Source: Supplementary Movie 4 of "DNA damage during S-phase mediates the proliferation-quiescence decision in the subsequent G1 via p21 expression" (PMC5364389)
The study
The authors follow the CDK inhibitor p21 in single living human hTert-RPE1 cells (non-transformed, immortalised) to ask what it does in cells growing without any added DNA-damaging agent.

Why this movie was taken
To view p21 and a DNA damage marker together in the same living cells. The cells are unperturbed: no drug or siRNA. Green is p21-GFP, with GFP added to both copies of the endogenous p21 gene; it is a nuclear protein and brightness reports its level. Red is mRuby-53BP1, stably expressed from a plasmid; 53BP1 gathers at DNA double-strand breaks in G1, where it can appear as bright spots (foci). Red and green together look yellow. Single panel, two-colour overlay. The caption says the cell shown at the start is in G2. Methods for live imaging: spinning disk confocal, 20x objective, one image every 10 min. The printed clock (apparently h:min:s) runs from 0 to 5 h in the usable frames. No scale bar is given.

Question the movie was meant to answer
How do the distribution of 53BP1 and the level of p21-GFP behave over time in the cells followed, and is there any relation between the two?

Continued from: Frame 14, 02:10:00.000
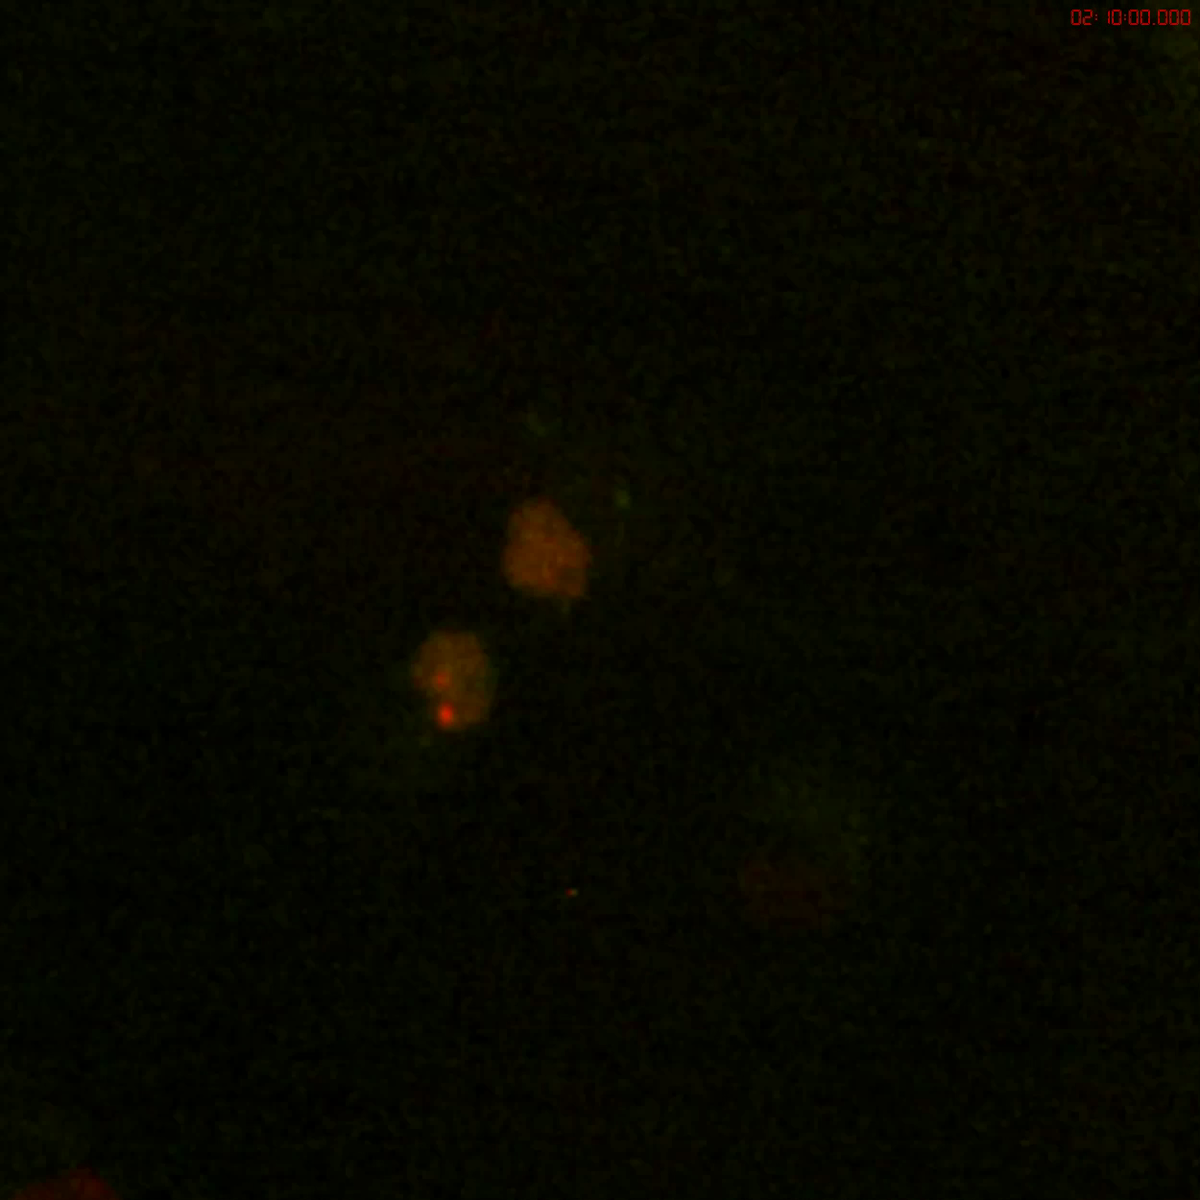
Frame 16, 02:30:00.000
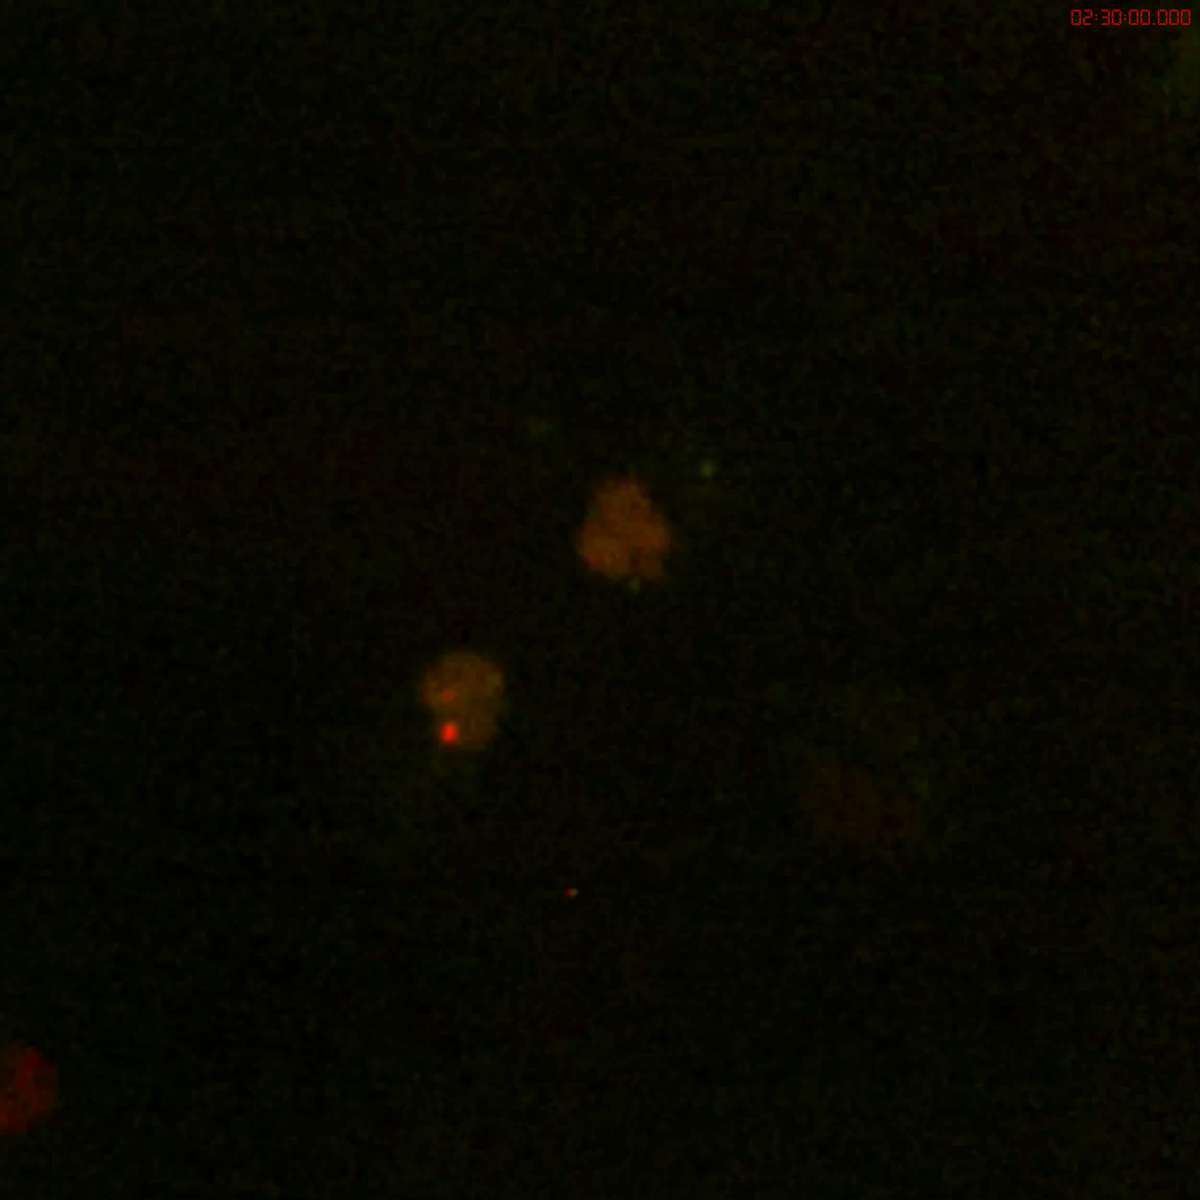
The focus-bearing daughter is sustaining its 53BP1 response, but its p21 has not yet clearly set it apart from its sister. The edge focus has strengthened further since 02:10 and the weaker one persists in the same relative place, so 53BP1 is still held on chromatin about 40 minutes after the focus became clear. p21-GFP is low and nearly level in the two nuclei, within about a tenth, and has not risen in either. The larger GFP share between the foci comes mostly from diffuse 53BP1 being about a tenth lower than in the sister. If break signalling is inducing p21, the delay for p53 to act, transcription, translation and GFP maturation has probably not yet passed.

The sister still has patchy 53BP1 without a distinct focus. Its p21-GFP shows that p21 is not exclusive to the daughter with foci; low p21 may be normal in early G1 or reflect p53 activity inherited from the mother. A neighbour now entering view has nuclear 53BP1 but almost no p21-GFP, which argues against mRuby bleed-through explaining the daughters' GFP.

The two daughters have separated by nearly another nuclear diameter, the sister's nucleus becoming more angular, probably under cytoskeletal force.

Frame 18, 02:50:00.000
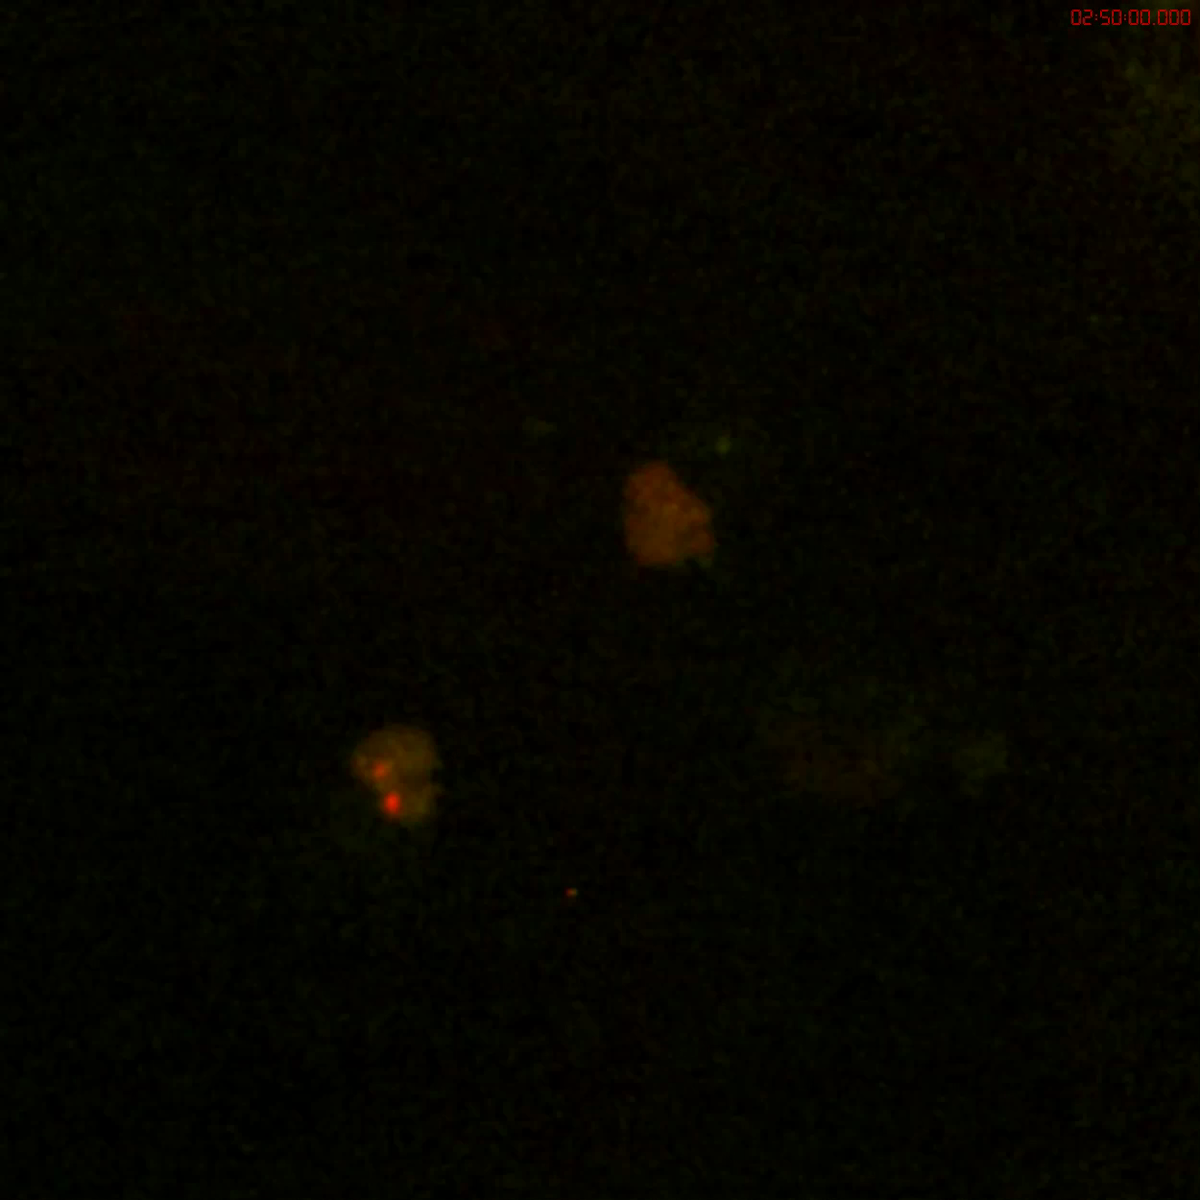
The focus-bearing daughter has kept its lesions marked for an hour, and its p21 is now starting to pull ahead of its sister's. Nuclear p21-GFP has risen by about a quarter since 02:30, to roughly 25% above the sister, which has barely changed. Diffuse 53BP1 has risen rather than fallen over the same time, so falling 53BP1 cannot explain the growing GFP share. This first real divergence comes about an hour after the foci became clear, a plausible delay for break signalling to act through p53: in a companion movie of the related reporter line, Nutlin-3 raised p21-GFP clearly only after about 90 minutes.

Both foci hold their relative positions as the sisters separate by another one and a half nuclear diameters, so 53BP1 is travelling with the same chromatin sites. The inner focus has become more distinct, through further 53BP1 recruitment or a better focal plane.

The sister shows no distinct focus, so the two cells are diverging despite sharing a mother. That fits unresolved damage sustaining p53-driven p21 synthesis in one daughter, although one pair cannot prove cause. More p21 should restrain CDK2 and delay S phase, but the movie does not report CDK activity.

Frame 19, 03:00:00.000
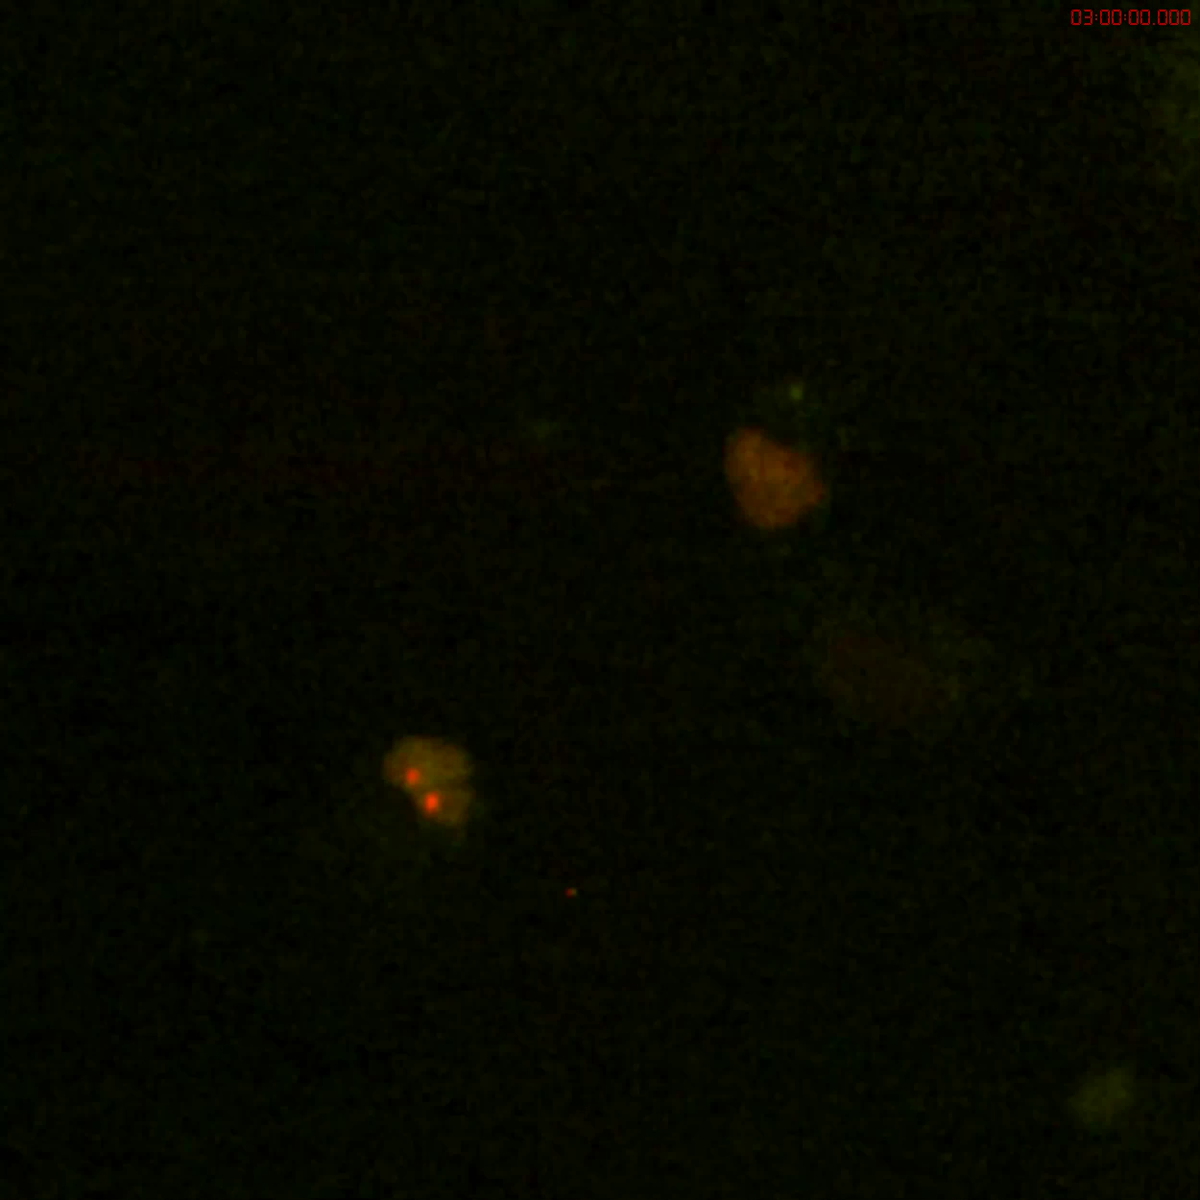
The focus-bearing daughter is still holding 53BP1 at both lesions, and the inner one is now almost as compact and bright as the edge focus. The two keep nearly the same separation while the nucleus turns slightly, so they behave as fixed chromatin sites. The inner focus probably gained 53BP1, although a shift in focal plane could also sharpen it; neither site shows signs of being resolved. A groove indents the nucleus between the foci, so this nucleus is probably lobed, with the inner focus in the larger lobe and the original edge focus in the smaller one. Uneven reassembly after mitosis could have produced it.

p21-GFP has pulled further ahead of the sister, from about 1.25 times to 1.4 times its level in ten minutes. Both nuclei look brighter in this frame and the focus-bearing one is a little more compact, so part of its own rise may be concentration, but the sister, imaged in the same frame, gained less.

The sister still has no distinct focus. The cells have separated by about another nuclear diameter, and the sister's GFP speck travelled with it outside the nucleus, as a cytoplasmic vesicle would.

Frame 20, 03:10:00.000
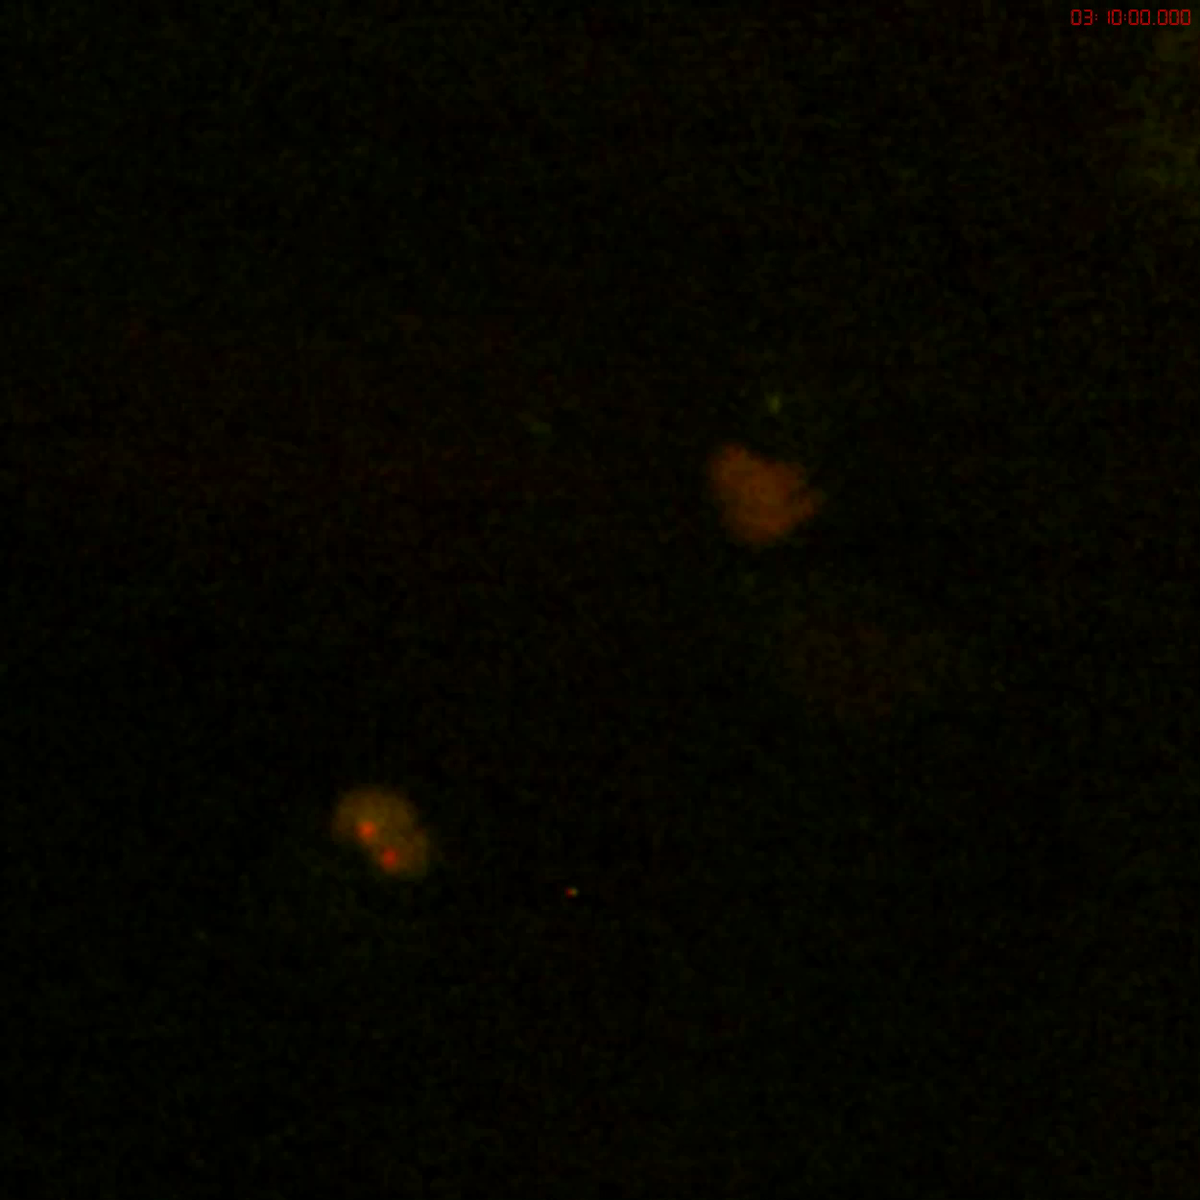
The focus-bearing daughter still marks the same two chromatin sites, about 80 minutes after the first focus became clear, but its original edge focus is losing 53BP1. The signal at that site, in the smaller lobe, has halved in ten minutes, while the inner focus and the diffuse 53BP1 have each dimmed by only about a tenth. A general exposure or focus change would affect them alike, so this is either 53BP1 release as the first lesion is repaired, or a local tilt of the smaller lobe. The inner site, which began as the weaker one, is now the brighter. The foci keep nearly the same spacing and orientation as the sisters draw apart by another half nuclear diameter.

The nuclear outline is softer, so the apparently shallower groove between the lobes may be defocus, though a flexible fold bent by cytoskeletal force is also possible.

p21-GFP contributes less to the signal in both daughters, in step with a general dimming of this frame, so this is not evidence of p21 degradation. Measured against its sister, the focus-bearing daughter has not lost ground: it has about one and a half times as much p21-GFP. Its sister still lacks a distinct focus.

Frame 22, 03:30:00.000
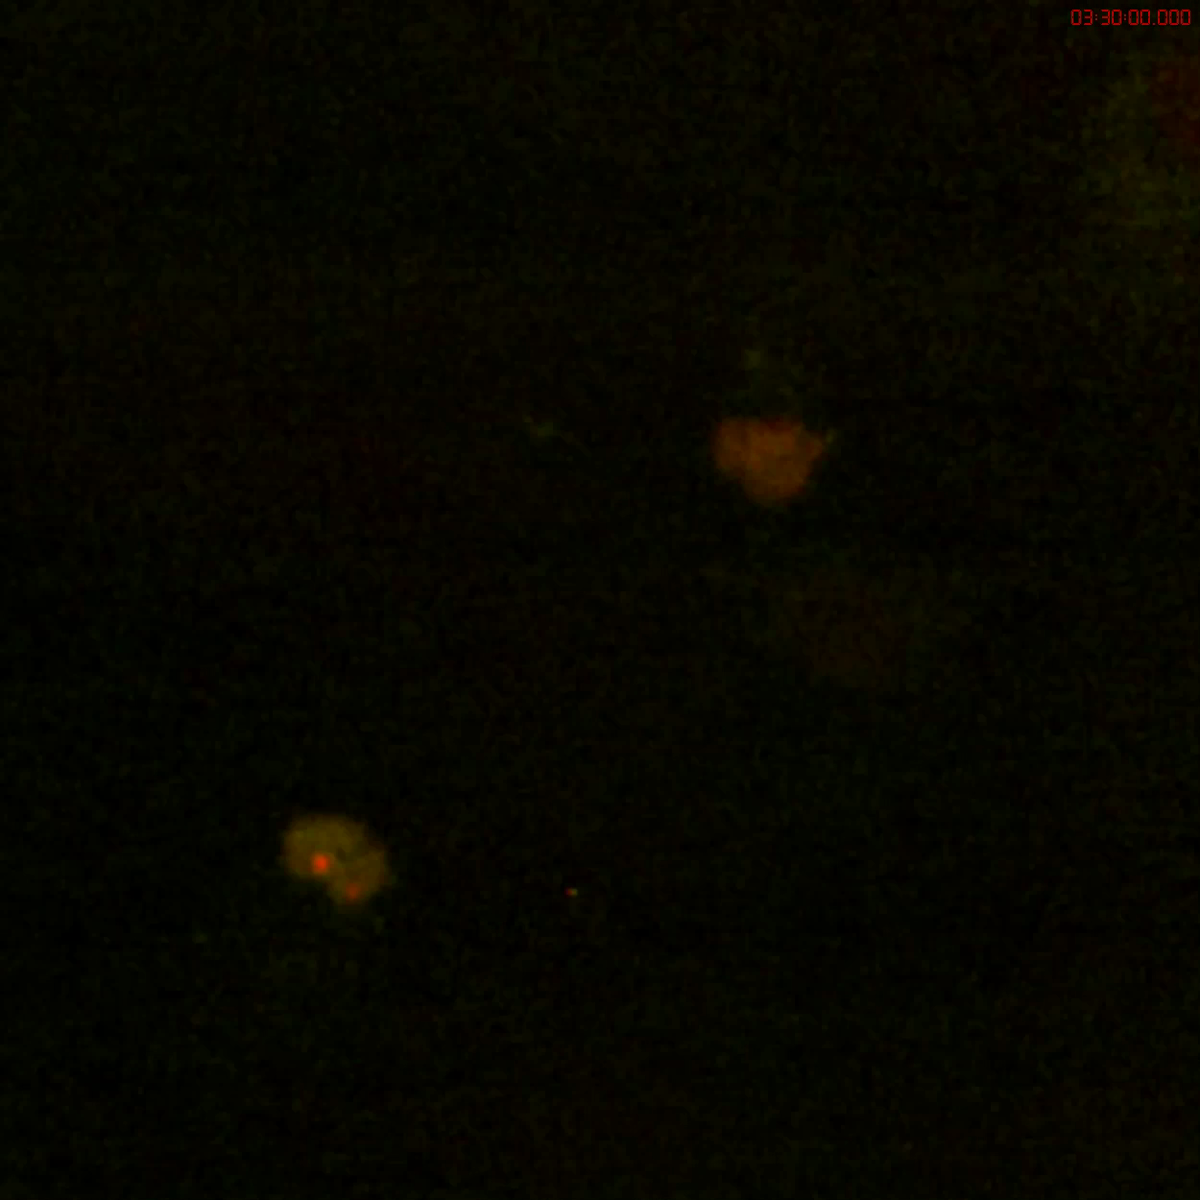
The focus-bearing daughter keeps accumulating p21 while one of its two lesions loses its mark. Between the foci, p21-GFP has risen by about a fifth since 03:10 and is now about two-thirds as bright as the diffuse 53BP1, which has not fallen, while the sister stays dominated by 53BP1. The p21 level is now over 1.6 times the sister's, so the divergence is still widening and the 03:10 dip was probably imaging variation. Ongoing p53-driven synthesis outpacing degradation is the likely cause.

The two chromatin sites have exchanged rank. The inner focus, in the larger lobe, is as bright as it has been, while the original edge focus, in the smaller lobe, has fallen to about a quarter of its 03:00 signal. The decline has been progressive over three frames, which suits 53BP1 release as a lesion is repaired, but the smaller lobe tilting out of focus remains possible. The groove between the lobes is clear again, which is consistent with a flexible fold.

The daughters have separated by about another nuclear diameter. The sister's nucleus is flattened on its leading side, probably by cytoskeletal force, and still lacks a distinct focus.

